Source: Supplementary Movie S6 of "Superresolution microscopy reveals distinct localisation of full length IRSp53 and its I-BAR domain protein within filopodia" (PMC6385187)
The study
The authors express full-length IRSp53, a membrane- and actin-linked protein, or only its membrane-binding I-BAR domain in cultured mouse neuroblastoma N1E-115 cells, and compare the thin membrane protrusions that form.

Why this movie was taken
It is part of an actin-dependency test. A living cell co-expresses mRFP-I-BAR (not shown) and GFP-actin (shown). Colours are an intensity heat map of GFP-actin, dark purple for low to white for high, not separate markers. Cytochalasin D (stated as 2 mM), which blocks actin polymerisation, was added 7 min after imaging began. Widefield fluorescence, single panel, one frame every 30 s; the printed clock, read as min:s, runs from 00:30 to 12:30. Scale bar 5 µm. A companion movie (S5) shows a neurite of a cell expressing full-length IRSp53; this file is taken as S6 from the file order, and the frames carry no label naming the construct.

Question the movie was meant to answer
What do the thin protrusions of an I-BAR-expressing cell do over time, before and after cytochalasin D is added?

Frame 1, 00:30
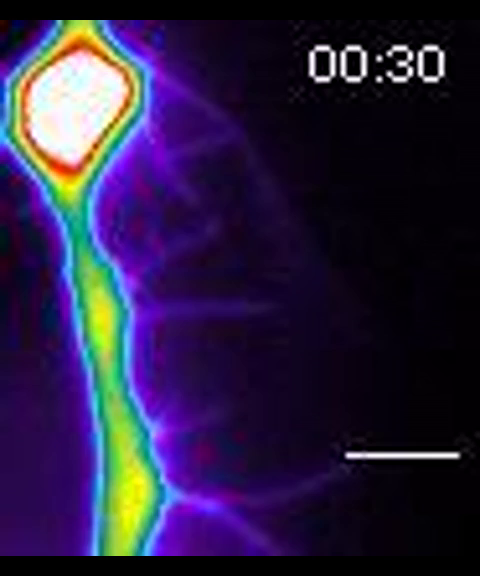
The cell is a neuroblastoma cell extending a neurite, a process normally supported by microtubules with actin beneath its membrane, and thin protrusions leave its side. In an ordinary filopodium, a bundle of parallel actin filaments grows at its tip-facing barbed ends and pushes the membrane out, while retrograde flow and disassembly draw it back. Full-length IRSp53 links the two sides of this process: its I-BAR domain binds and curves the membrane outward, and its SH3 domain recruits actin regulators such as Ena/VASP proteins and N-WASP (PMC6351565). The I-BAR domain alone lacks that recruitment, so its protrusions may be membrane tubes that need little actin turnover. In melanoma cells, however, most I-BAR-induced protrusions contained sparse, poorly bundled actin and needed it for long-term maintenance (PMC2682576). Cytochalasin D, which caps barbed ends, will test this at 7 min.

Before the drug, the neurite already bears several protrusions along one flank. One is straight and about 6 µm long, another forks close to a bulge in the shaft, and others near the large swelling are bent or meet each other, unlike a simple stiff spike. All carry GFP-actin, but far less than the shaft or swelling. That difference partly reflects thickness in widefield, and GFP-actin reports monomers as well as filaments, so the faint signal does not prove that they contain a bundle. Whether they are moving cannot be told from one frame.

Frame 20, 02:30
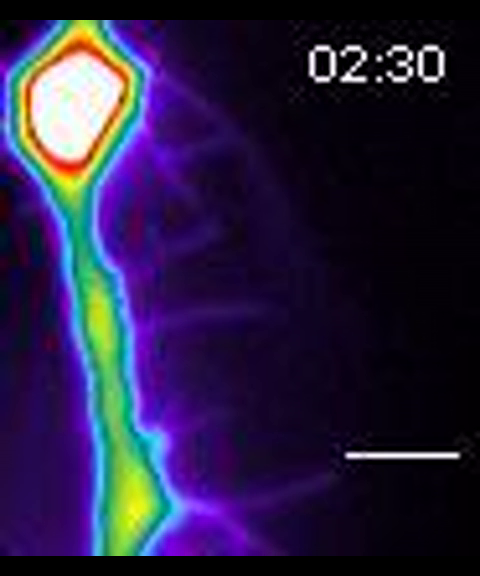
The protrusions barely change in length during these two minutes, although the neurite's own actin is visibly active. The straight protrusion keeps its tip in place while its base shifts about half a micrometre toward the fork, so its inner part tilts, and the long branch of the fork ends about where it did before. Conventional filopodia often grow or shrink by micrometres in this time, so their steadiness fits membrane tubes held by the I-BAR domain. It is not proof: some protrusions of the companion cell with full-length IRSp53 are just as still over these minutes, and in melanoma cells stationary I-BAR protrusions mostly contained actin (PMC2682576). A stable actin core or tips stuck to the substrate could therefore also explain it.

Beside the small protrusion just above the fork, the shaft gathers GFP-actin in a spot that brightens from about 01:00 and becomes a knob roughly 1 µm wide by 02:30. This is probably local polymerisation under the membrane, like the actin patches that precede filopodia in dendrites (PMC4381785), though cytoplasm filling a bulge would look similar. No new protrusion has emerged from it. Because the drug is not yet present, this steadiness is the baseline: persistence after 7 min will be informative only against it.

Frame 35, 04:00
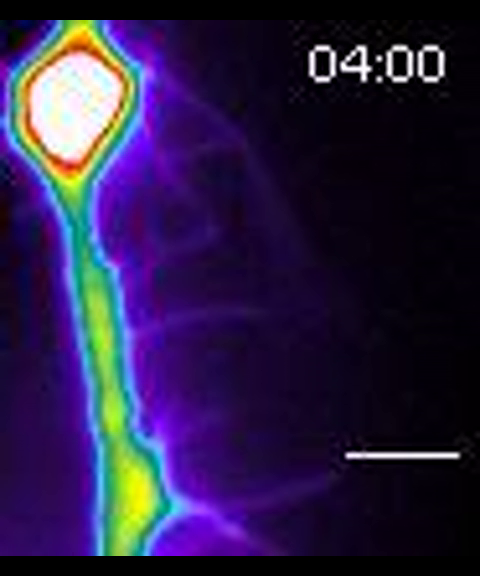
The neurite keeps remodelling its actin while its thin protrusions stay put. The knob did not become a filopodium: it flattens from 03:00 and blends into the bulge around the fork, which broadens on that side. The cell probably disassembled the local actin or let its cytoplasm flow back, so the idea that this patch was a filopodium precursor is now weaker. In the shaft just above it, a new GFP-actin concentration appears by 03:00 and persists to 04:00. This could be local assembly, actin moving along the shaft, or a thicker stretch of neurite.

The straight protrusion holds its tip in nearly the same place and keeps the tilt it had gained by 02:30, its base moving no more than about 0.2 µm further toward the fork. A base that shifted and then stopped under a steady outer end favours an anchored tip, and a flexible membrane tube would allow this, though a thin actin bundle could pivot too. The long fork branch also keeps its length, extending the pre-drug baseline.

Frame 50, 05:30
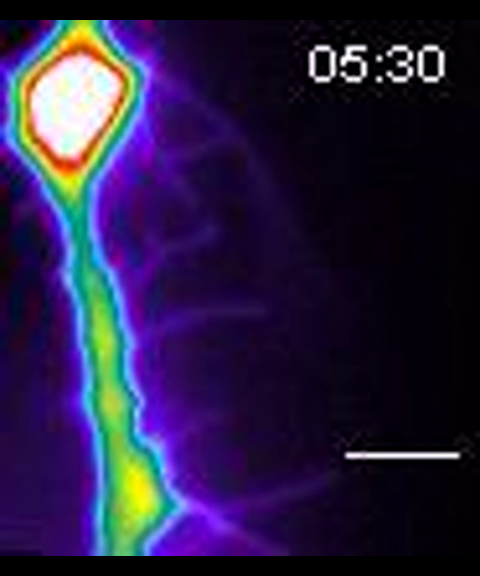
The neurite reshapes its edge while most of its thin protrusions hold their length, still before cytochalasin D. The shoulder on the upper shaft smooths out by 05:00, and small bumps appear along both edges by 05:30, leaving the shaft slightly beaded. Local turnover of cortical actin could do this, as could cytoplasm shifting inside the shaft. The bumps are too new to call protrusions.

The straight protrusion, the long fork branch and the bent one below the swelling keep their outer ends nearly fixed. The long protrusion arching from the swelling behaves differently: the bend where a side strand meets it drifts about half a micrometre toward the swelling, becoming a smoother curve. The protrusion is probably flexible and sliding or being pulled sideways, perhaps through that strand. Its far end is fainter at 05:30, but too close to background to tell retraction from loss of focus. The baseline is therefore stable length with some bending, not complete stillness, so modest bending after 7 min should not be credited to the drug.

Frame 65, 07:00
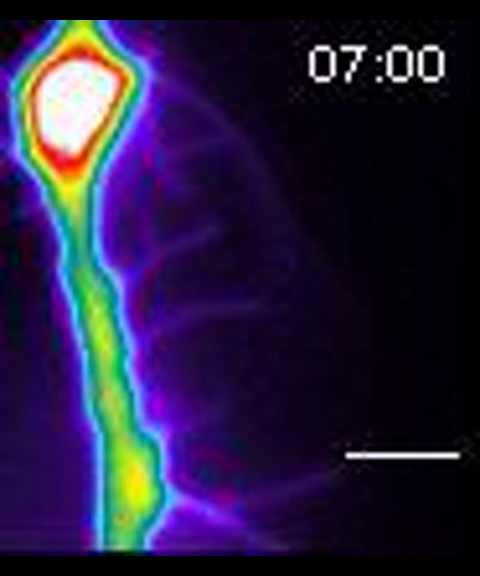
The cell reaches the time of cytochalasin D addition with its protrusions still extended and its neurite still remodelling. Any effect of the drug should come later, so this interval completes the baseline. The straight protrusion and the long fork branch keep their lengths, while the hooked protrusion below the swelling straightens with its outer end nearly fixed. A flexible, anchored membrane tube could do this if its slack were taken up at the base, though bending of a thin actin bundle is also possible.

The far part of the long arching protrusion is traceable again, so its fading at 05:30 was probably focus or contrast, not retraction.

The neurite's bulge draws back slightly from the fork, and a shoulder forms on the upper shaft from 06:30. GFP-actin also rises in the neck as the swelling's brightest core contracts slightly. Cytoplasm may be shifting into the neck under cortical tension, or actin may be redistributing; this signal cannot separate them.

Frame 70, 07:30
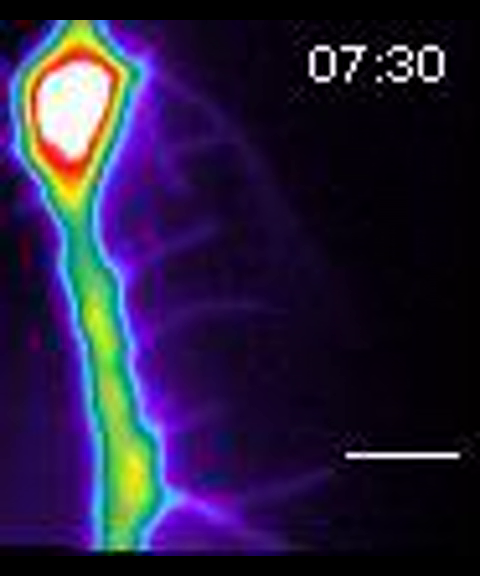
The thin protrusions have not collapsed half a minute after the stated time of cytochalasin D addition, while the swelling pulls in its edge. The straight protrusion, the long fork branch and the formerly hooked one keep their outer ends where they were. In neuronal growth cones, cytochalasin can clear peripheral actin within minutes, but how soon the drug reached this cell is unknown, so this persistence is only a first hint of low dependence on actin assembly.

The swelling's flank facing the protrusions moves inward by about 0.2 µm, continuing a retreat that was under way by 07:00, and leaves a sharper corner where the long arching protrusion begins. That shape suggests an anchored protrusion holding the membrane as cytoplasm withdraws. Myosin contraction no longer balanced by new polymerisation could add to this, but the core was already shrinking before the drug.

GFP-actin in the lower neck slips back slightly but stays above its 05:30 level, and in the upper neck it keeps rising. Spread of actin-rich cytoplasm from the swelling into the neck therefore remains possible. A short strand beside the swelling and a small protrusion above the fork look clearer, which may reflect focus rather than growth.

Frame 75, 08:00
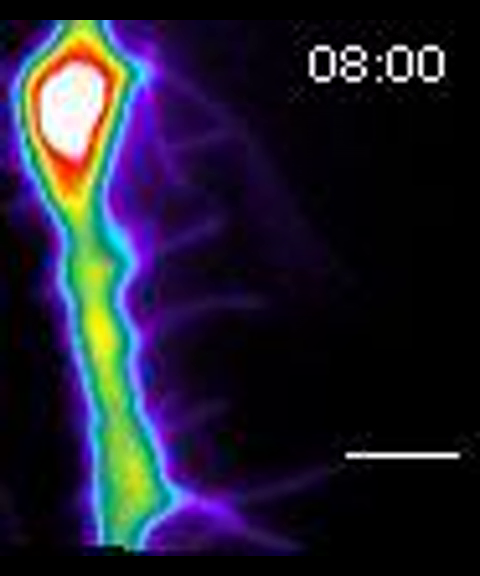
About a minute after the stated addition of cytochalasin D, the neurite shaft changes shape abruptly while its thin protrusions persist. Just below the swelling, the shaft pushes out a shoulder of just over 1 µm toward the base of the formerly hooked protrusion, and GFP-actin becomes brighter in the neck and mid-shaft. Cytochalasin often makes cortical actin contract into clumps in other cells, so a weakened, unevenly contracting cortex could produce this, as could cytoplasm moving down from the swelling. The shoulder is larger than those that came and went before the drug, but it needs to last.

The haze over the whole field falls sharply in the same half-minute, so fluid addition, focus or display also changed here. The brightening cannot be credited to the drug from this step alone, and the drug may have arrived only now.

Near the fork, GFP-actin dims in the bulge, and its edge draws into a cone pointing along the branches. With the corner at the swelling, this fits protrusions anchoring the membrane as the shaft reshapes around them.

The straight protrusion, the long fork branch and the formerly hooked protrusion keep their outer ends. The straight one is also as narrow as before, so a large loss of focus is unlikely.

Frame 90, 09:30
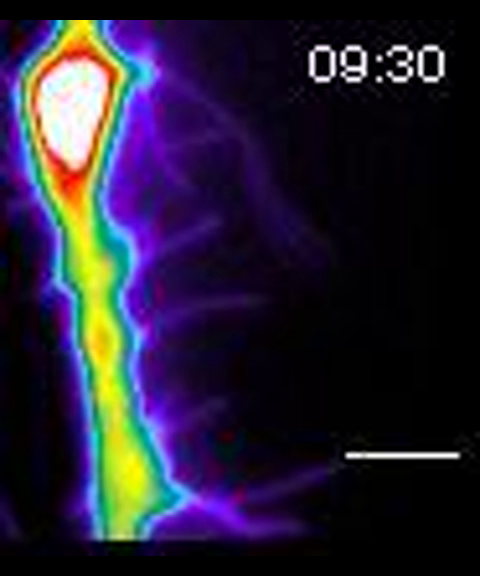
Two and a half minutes after cytochalasin D, most of the I-BAR cell's protrusions still hold their length, but some now bend. The straight protrusion, the formerly hooked one and the fork's long branch keep their outer ends. In the companion cell with full-length IRSp53, one tracked protrusion that had been steady for 7 min was already about 2 µm shorter by this time under the same treatment. Continued barbed-end growth is therefore probably not needed to maintain these over this time; stable filaments or adhesion could also hold them. The lower fork branch swings toward the long one by 08:30 and stays there. From 09:00 the long arching protrusion bows inward, its far end sitting perhaps a micrometre nearer the neurite. Lost tension or detachment could do this, though it also bent before the drug.

GFP-actin rises along the shaft and neck, the neck widens slightly, and the swelling's brightest core extends toward it. Actin-rich cytoplasm may be spreading, but brightening this general could partly be focus. The fork bulge brightens too, so its dimming at 08:00 was temporary. The upper shoulder persists and a corner forms opposite it. Because the shaft widens there rather than narrowing, filling from the swelling explains this at least as well as uneven cortical contraction.

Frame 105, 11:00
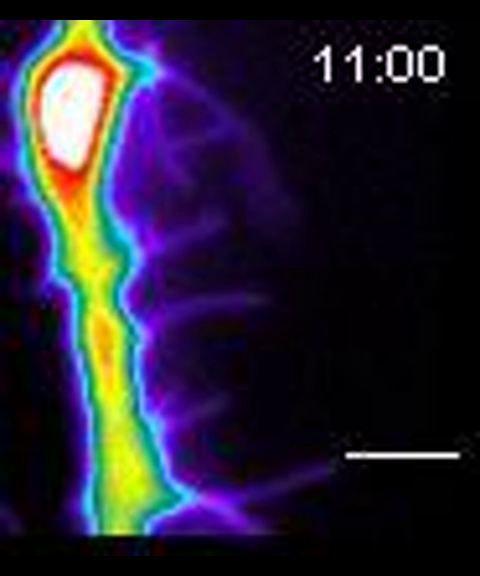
Four minutes after cytochalasin D, the I-BAR cell keeps most of its protrusions while its shaft is drawn out into points beneath them. The rounded shoulder below the swelling sharpens into a cone aimed at the formerly hooked protrusion, and a smaller point forms at the base of the straight one. Each advances by only about 0.2–0.3 µm, while the waist between them stays where it was. The membrane therefore moves outward at the protrusion bases and does not retreat between them. This fits anchored protrusions resisting a softened shaft, or cytoplasm filling their bases, better than a cortex contracting around them. The straight protrusion and long fork branch still keep their outer ends, and neither loses GFP-actin, so stable filaments inside them remain possible.

The long arching protrusion is the exception: its traceable end moves inward step by step, by 1–2 µm in all, and its outer part blurs. It may be retracting or detaching and swaying out of focus; this is beyond its pre-drug bending, but one protrusion cannot prove a drug effect.

The lower fork branch swings back away from the long one by 10:00, so its displacement was reversible.

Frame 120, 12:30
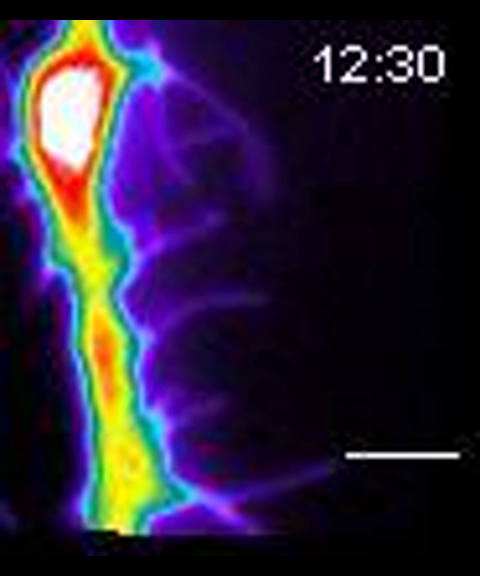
Five and a half minutes after cytochalasin D, the I-BAR cell still keeps most of its protrusions, so ongoing barbed-end assembly is probably not needed to hold them out. The straight protrusion keeps its outer end while its inner part sags into a curve toward the point at its base. This fits a flexible tube anchored at its far end, though a thin filament bundle could also bend. GFP-actin in it and in the long fork branch stands out more than before the drug, and it remains in the formerly hooked protrusion, so none is shown to be free of filaments.

The long arching protrusion's traceable end comes in about another 1–2 µm, while its inner part and side strand hold their places. Its outer part is now better defined, making real shortening or curling likelier than focus loss. The swelling's corner at its base extends outward by about 0.3 µm, perhaps drawn out by tension or filled by cytoplasm.

GFP-actin strengthens in the neck and mid-shaft, perhaps through redistribution. The cone below the swelling blunts by about a quarter of a micrometre after 11:00, so it was less lasting than the point below it, while the corner on the opposite flank grows outward. Without an untreated control, the drug's part in this reshaping stays uncertain.

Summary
In N1E-115 cells, I-BAR can bend membrane outward, while actin assembly normally drives ordinary filopodia. This I-BAR cell's neurite already carries its thin, GFP-actin-containing protrusions at 00:30. Through 07:00 most keep their outer ends while bases shift and a few bend; a GFP-actin knob near the fork forms by 02:30 and flattens from 03:00 without making a protrusion. The swelling's brightest core shrinks over the same minutes. Cytochalasin D goes in at about 7 min. At 07:30 the protrusions persist. By 08:00 the haze over the field has dropped sharply and the shaft has pushed out a shoulder of just over 1 µm. From 09:00 the long arching protrusion bows inward and then shortens or curls, with its traceable end several micrometres closer by 12:30. The straight one, the formerly hooked one and the long fork branch stay extended. Meanwhile the shaft widens, brightens in GFP-actin and forms outward points at several protrusion bases. Tethering by anchored protrusions, or cytoplasm filling their bases, probably explains these points better than contraction, because the waist between them barely retreats.

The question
The I-BAR cell's thin protrusions mostly hold their length, with modest bending and pivoting, both before and after cytochalasin D. The frames at 00:30, 04:00 and 07:30 give the baseline; 09:30 and 12:30 show most still extended, while the long arching one draws in. I saw no clear new long protrusion. In the companion cell with full-length IRSp53, treated in the same way, some protrusions are equally steady before the drug, but several bend or shorten after 08:00, one by about 5 µm by 12:00. That suggests the treatment works and that these I-BAR protrusions resist it better, though each movie is one cell. Maintenance for these minutes probably does not need continued barbed-end growth, yet GFP-actin remains inside, so stable filaments are possible. In melanoma cells, I-BAR protrusions did need actin for long-term maintenance (PMC2682576). I-BAR is not shown, there is no vehicle control, and the sudden haze change leaves the exact time of drug arrival and the shaft brightening uncertain.

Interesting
First, the neurite edge sharpens into points at protrusion bases: at the swelling's corner by 07:30, where the flank retreats, and on the shaft by 11:00, where the points grow outward. The swelling's corner also extends about 0.7 µm between 08:00 and 12:30. Protrusions may be adhesive tethers on a softened shaft. I am moderately confident of tethering, with low confidence in contraction on the shaft. Cutting one by laser should let its point relax; blebbistatin should reduce the points if myosin matters; interference reflection would show adhesion.

Second, the swelling's brightest core narrows from 4.9 to 3.9 µm before the drug, reaches 3.4 µm by 08:00 and then holds, whereas the shaft brightens mainly from 08:00. This mismatch argues against a simple transfer of actin from core to shaft; bleaching, focus or changing thickness could contribute. Confidence is low to moderate. A cytoplasmic volume marker and photoactivated actin, with vehicle controls, would separate these.

Third, only the long arching protrusion clearly draws in. It may be weakly attached, or depend more on actin than its neighbours. Confidence is moderate for the withdrawal, low for the cause. LifeAct, I-BAR and membrane imaging in three dimensions, across many cells, could test it.

